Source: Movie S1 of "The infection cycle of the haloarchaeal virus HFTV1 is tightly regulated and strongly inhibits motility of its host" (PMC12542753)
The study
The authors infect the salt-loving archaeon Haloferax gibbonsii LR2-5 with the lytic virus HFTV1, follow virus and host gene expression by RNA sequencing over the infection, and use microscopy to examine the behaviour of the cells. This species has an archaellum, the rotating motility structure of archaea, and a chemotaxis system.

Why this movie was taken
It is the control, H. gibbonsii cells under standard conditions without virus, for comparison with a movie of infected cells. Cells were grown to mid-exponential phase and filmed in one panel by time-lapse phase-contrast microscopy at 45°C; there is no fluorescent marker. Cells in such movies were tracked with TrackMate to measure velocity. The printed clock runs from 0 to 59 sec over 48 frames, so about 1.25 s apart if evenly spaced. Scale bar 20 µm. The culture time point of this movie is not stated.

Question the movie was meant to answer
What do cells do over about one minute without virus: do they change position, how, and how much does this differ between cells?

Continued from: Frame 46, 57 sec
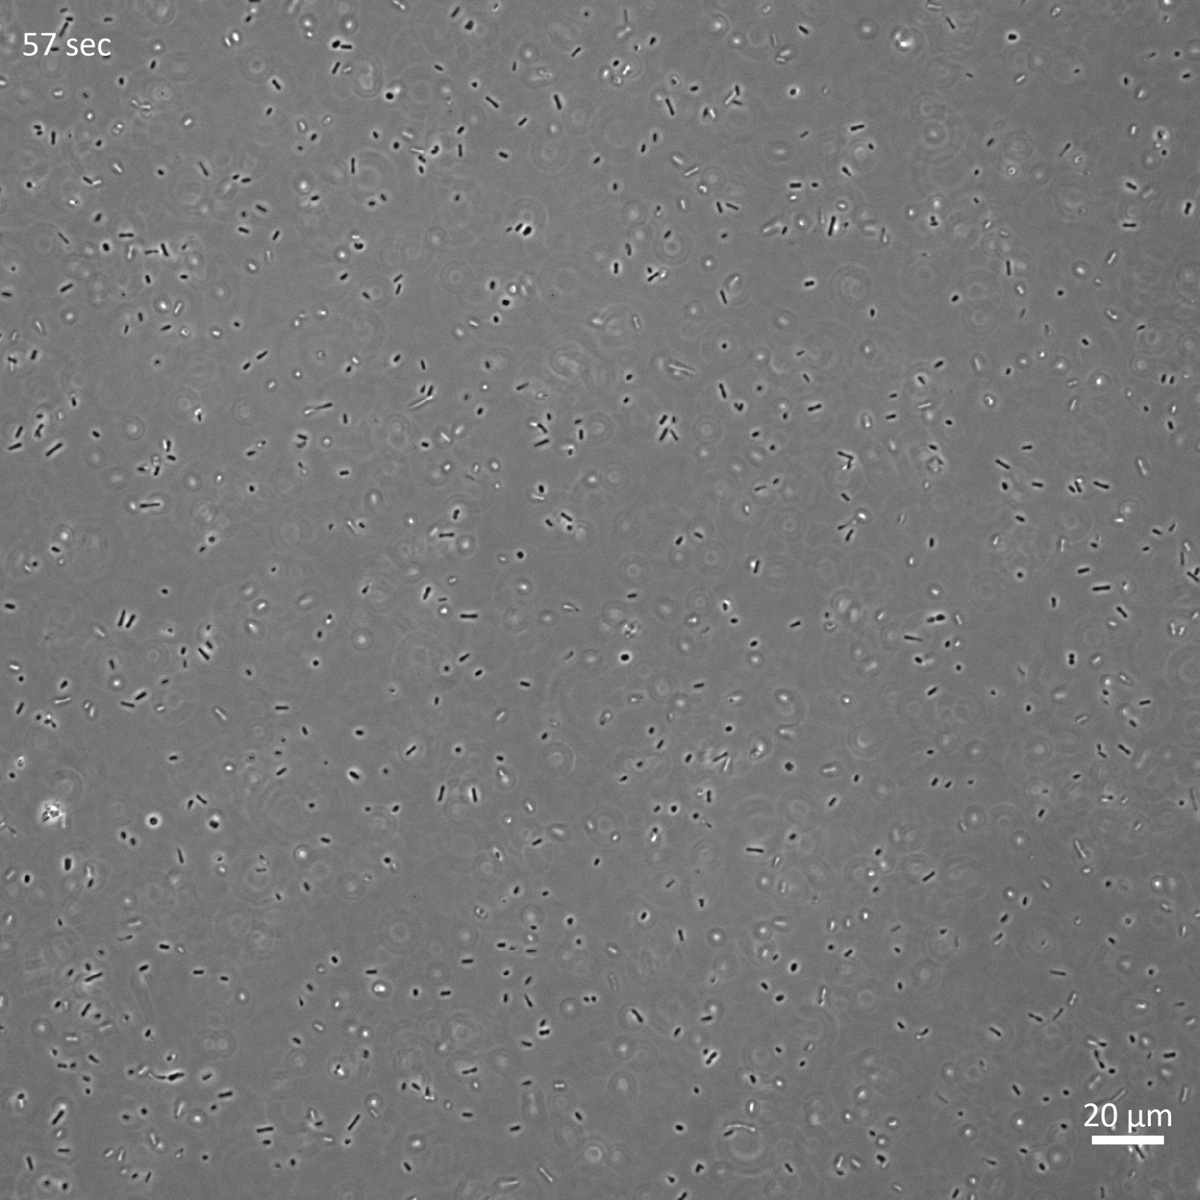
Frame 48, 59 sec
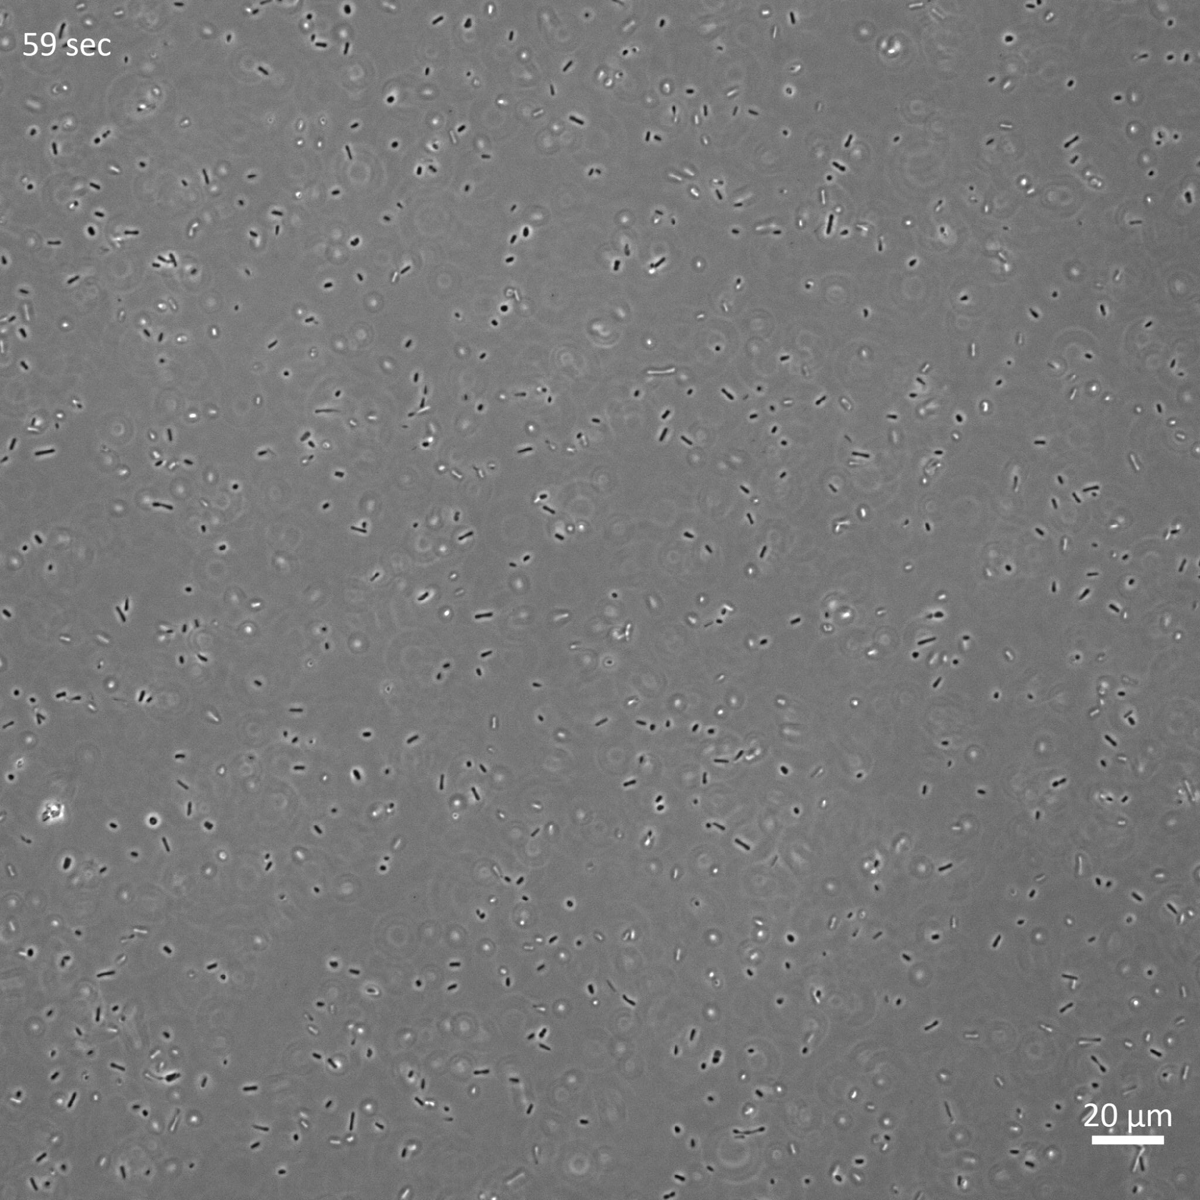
The swimmers are still running at the last frame, each at its own pace. Two long rods about 25 µm apart head the same way in nearly even steps, covering about 5.5 and 4 µm in 2.5 s (2.1 and 1.7 µm/s). The slower one tips and levels again without losing its heading, so its axis can wobble while the archaellum probably keeps pushing. A third long rod creeps about 3 µm in the opposite direction, again arguing against a shared current as the drive. Two nearly parallel rods, about 2.5 µm apart, close up into a V; this may be chance contact or Brownian motion, and cannot show adhesion. The large clump and a dot-like cell beside it stay fixed.

The uninfected baseline is therefore a mixture, and it is not steady. About half of the followed cells swim, with runs of about 1 to 6 µm/s at first and mostly 1 to 3 µm/s by now. Of some 900 cells in view, only about a dozen keep one place all minute; others turn loosely or drift at a few tenths of a micrometre per second. Sharp reversals are no commoner among straight runs than chance crossings would give, so they must be rare. Untracked cells and motion in depth remain the main gaps.

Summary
Uninfected *H. gibbonsii* rods swim freely in liquid, probably pushed or pulled by rotating archaella, which are too thin to see here. By 3 sec most rods had left their places in many directions. Runs followed the long axis: one rod covered about 22 µm by 14 sec, near 6 µm/s, while many others made 2 to 3 µm/s. Neighbours moving in opposite directions show that no shared current drives them, although cells that do not swim drift together at up to about 0.3 µm/s. Headings also changed gradually, as in a rod whose path bent with its axis by 18 sec. Two touching rods parted by 22 sec. The swimmers slowed together: the median straight run fell from about 2.8 µm/s in the first 10 s to about 1.9 µm/s by 30 sec and 1.8 µm/s at the end, while the share of followed cells that swim stayed near half. A few cells stayed put or pivoted, and the large clump kept its place from 0 to 59 sec. Focus was lost slowly from about 15 sec and restored in one step between 46 and 47 sec, without any return of speed.

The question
Without virus, many cells change position within a minute, by directed swimming rather than drift or diffusion. The movie answers this clearly: 0 to 3 sec shows the widespread displacement, 10 to 14 sec the sustained runs and differing headings, and 57 to 59 sec the persistence. It answers the difference between cells fairly well. About half of the cells that could be followed over four frames advanced faster than 1 µm/s; swimmers ranged from about 1 to 6 µm/s early and mostly 1 to 3 µm/s late. Others pivoted, drifted or stayed fixed, but only about a dozen of some 900 kept one place all minute. Cells that change depth are lost and speed in depth is unseen, so these are estimates. The pace is below the 6.5 µm/s average published for this strain at 42°C [PMC7921747]. As the baseline itself falls within a minute, comparison with infected cells should match time after mounting.

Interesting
1. The swimmers slowed by about a third, mostly in the first 25 to 30 s. The fall is fairly sure, its cause a guess: cooling on the stage, which might also shift focus, or less oxygen or energy. In *H. volcanii* two speeds, about 2.2 and 4.2 µm/s, probably mark forward and reverse swimming [PMC6509185], so fewer cells in the faster mode is another possibility. Logging sample temperature and varying oxygen, with labelled archaella, would test these.

2. Sharp reversals were no commoner than chance: 3 candidates, where mistaken matches alone gave 0 to 4, against about 260 runs that continued. A *Haloferax* with a mean run near 15 s [PMC7478972] would have given about 20. Switching is therefore probably rare here, or hidden by pauses or turns. Confidence is moderate. Faster filming comparing wild type with *cheY* mutants would test it.

3. Some cells kept their place while their angle swung (14 sec), and one stout cell repeatedly turned into a bright ring and back, as if tipping upright (22 to 27 sec). They may be held at one end by pili or an archaellum, with or without a working motor. Attachment is fairly likely; its molecular basis is a guess. Pilin and archaellin deletions, or gentle flow, would test it.

